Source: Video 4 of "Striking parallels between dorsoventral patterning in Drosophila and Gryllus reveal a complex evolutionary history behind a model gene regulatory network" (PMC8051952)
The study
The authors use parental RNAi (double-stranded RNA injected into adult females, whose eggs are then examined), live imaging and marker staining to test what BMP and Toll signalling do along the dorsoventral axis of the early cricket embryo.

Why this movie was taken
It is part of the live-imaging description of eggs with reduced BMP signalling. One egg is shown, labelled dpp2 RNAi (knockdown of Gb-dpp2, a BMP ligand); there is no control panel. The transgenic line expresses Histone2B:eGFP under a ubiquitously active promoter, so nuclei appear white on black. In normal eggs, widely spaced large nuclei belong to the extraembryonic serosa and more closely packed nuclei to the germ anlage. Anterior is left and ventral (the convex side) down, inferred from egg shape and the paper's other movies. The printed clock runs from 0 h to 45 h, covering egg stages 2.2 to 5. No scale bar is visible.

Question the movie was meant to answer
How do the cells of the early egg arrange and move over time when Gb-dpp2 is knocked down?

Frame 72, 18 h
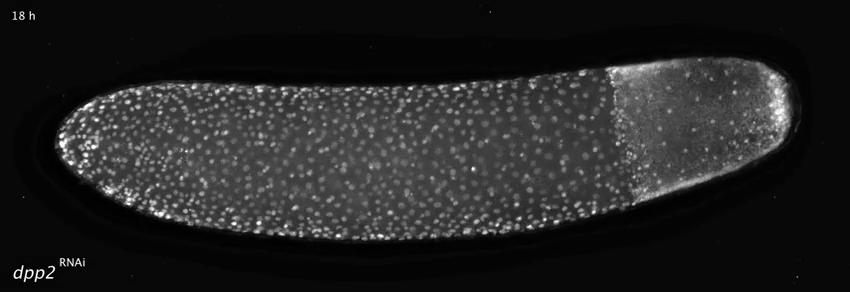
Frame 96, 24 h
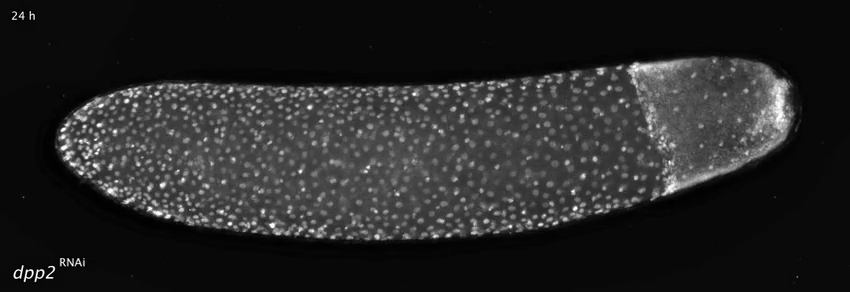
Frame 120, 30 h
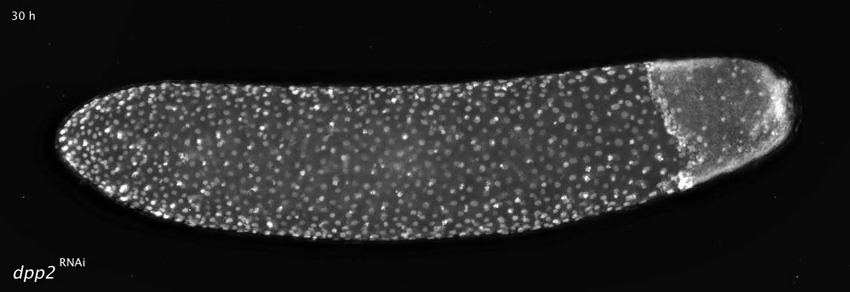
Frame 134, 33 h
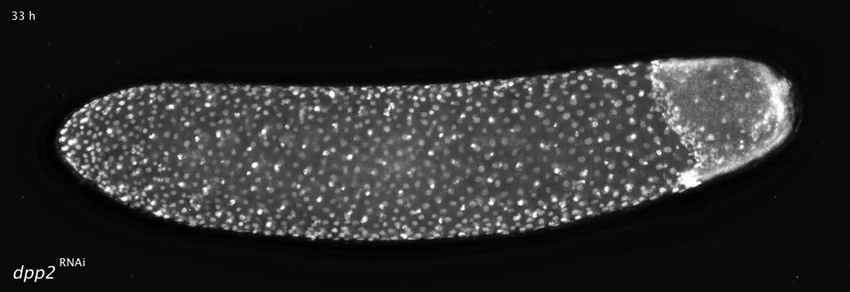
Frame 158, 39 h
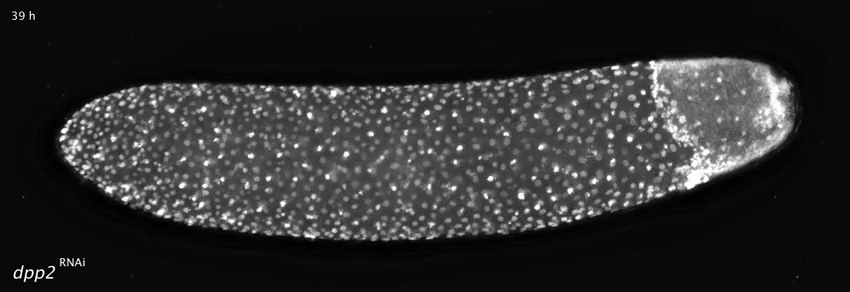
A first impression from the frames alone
A timed burst of nuclear motility occurs under serosa but not within the anlage. Seen: bright nuclei in the serosal region change places from about 21 h, peak near 25-26 h and quieten by about 33 h, while smooth serosal nuclei hold their pattern and large nuclei within the anlage stay almost still. Inference: if both bright classes are yolk cells, their movement depends on the tissue above them or on local yolk state, and the burst falls as anlage contraction slows. Motile blood-like cells or serosal nuclei shifting inside cells are less likely alternatives.

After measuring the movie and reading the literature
Egg's outer cell sheet slides over yolk
In this one cricket egg, what looked like bright nuclei swapping places is mostly a brief rearward slide of the outer cell layer, which most of the trackable bright nuclei, probably lying in the yolk below, do not follow.

First, what went against a broad claim. In the other eggs bright nuclei did not clearly lag behind the serosa: 1 of 9 and 16 of 63 in two controls, no more than with shuffled brightness labels, and only a weak excess in tkv RNAi. None of the seven other eggs gave a single pulse ordered from front to back by the peak-time test, though posterior sheet displacements occur in all. The finding is therefore about one egg.

In that egg the burst is real, but the first reader largely reversed the roles of the two nuclear classes. The movie holds about 91 distinct images, 0.5 h apart, and the mid-serosal pattern loses similarity near 25-26 h before recovering. Dim serosal nuclei moved rearward by a median 17.5 px over 24.5-28.5 h, the brightest by 3 px. Compared with dim neighbours, 14 of 21 bright nuclei moved less than half as far; shuffling gives 24%. Only 63% of tracks survived, but rows of dim nuclei streaming past fixed bright spots are visible without tracking. Two measures show the slide passing rearward between about 25 and 28 h. Egg edges stay within 1 px.

Bright nuclei also show a modest rise in step size at 24-31 h, which partly favours the first reader, although the bright set grows at the same time. Inside the anlage there is no clear burst. That contrast needs no tissue-dependent motility of yolk cells: the serosal sheet moved.

That the bright nuclei lie in yolk is inferred. The paper labels such nuclei inside the dpp2 anlage as yolk nuclei, but merged stereo stacks give no depth. A third of bright nuclei did not lag and may be serosal.

The cause is untested. The rim moves smoothly through 25 h. One stretch of serosa ahead of the rim lengthened before and shortened during the slide; an overlapping stretch barely relaxed. Yolk contraction at depth remains possible. Whether reduced BMP signalling matters cannot be told from one egg.

The source text, five figures and reporting form examined do not report the slide. The nearest paper opened, on Megaselia, already shows serosa and yolk decoupling and sliding past each other. This is at most a new cricket case of that kind. Depth imaging with a membrane marker in several matched eggs would decide.

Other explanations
1) Bright yolk cells become motile under the serosa (first reader): the large displacement is in the dim class, but a modest bright rise remains. As main event 7%; as minor component 35%.
2) Stage drift, rolling or focus change: edges fixed within 1 px and the delay is ordered along the egg. 3%.
3) Yolk contraction drags the serosa: could explain a travelling pulse and earlier reverse drift; bright nuclei barely moving argues against it near the surface, but not at depth. Untested. 25%.
4) Tracking error: 37% of tracks lost; the imposed-shift test used rigid motion, so it does not test two layers crossing. The colour-time picture and kymograph show the same thing without tracking. 5%.
5) Blood-like cells: bright spots persist and are nearly fixed later. Under 3%.
6) Specific to dpp2 loss: posterior sheet displacement occurs in controls (dim medians 10-14 px), but the single ordered pulse was found only here, so egg-to-egg variation and knockdown cannot be told apart. Cannot rank.
Some sharp Video 5 events near 45-46 h occur in several eggs together and may be environmental.

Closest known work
Nearest, opened: PMC6231767, Megaselia abdita: serosa coupled to yolk sac during a pause, then decoupled and sliding past it. Same: serosa slides relative to yolk. Different: a fly, spreading edge, membrane markers and Mmp1 test. Left as new: one cricket egg with a brief travelling serosal slide and lagging bright nuclei. Opened: PMC7645651, Tribolium serosal tension, recoil and fluidisation; same: stretched serosa; different: no slide over yolk nuclei in the passages read. Abstract only: PMC9259616, Gryllus nuclear movements at the earlier syncytial stage. Nakamura et al. 2010 (Gryllus live imaging, cited by the source) was not found by search and not read; it may describe serosal movement.

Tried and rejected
My earlier statement that clear narrow slides occur in both controls and tkv was too strong and is withdrawn: peak times are not ordered there. A bright threshold of three times median found none inside the anlage after 22 h, so a top-12 detector was used. Small-window displacement inside the anlage was noisy. A first displacement script failed on a library argument; its replacement recovered an imposed 2.3, 0.5 px shift as 2.17, 0.53. Rim estimates before about 14 h jumped between features and were ignored. Not run: depth imaging, membrane marker, perturbation; none is possible from these files. Searches for yolk contraction and stick-slip in insect eggs gave no closer case.

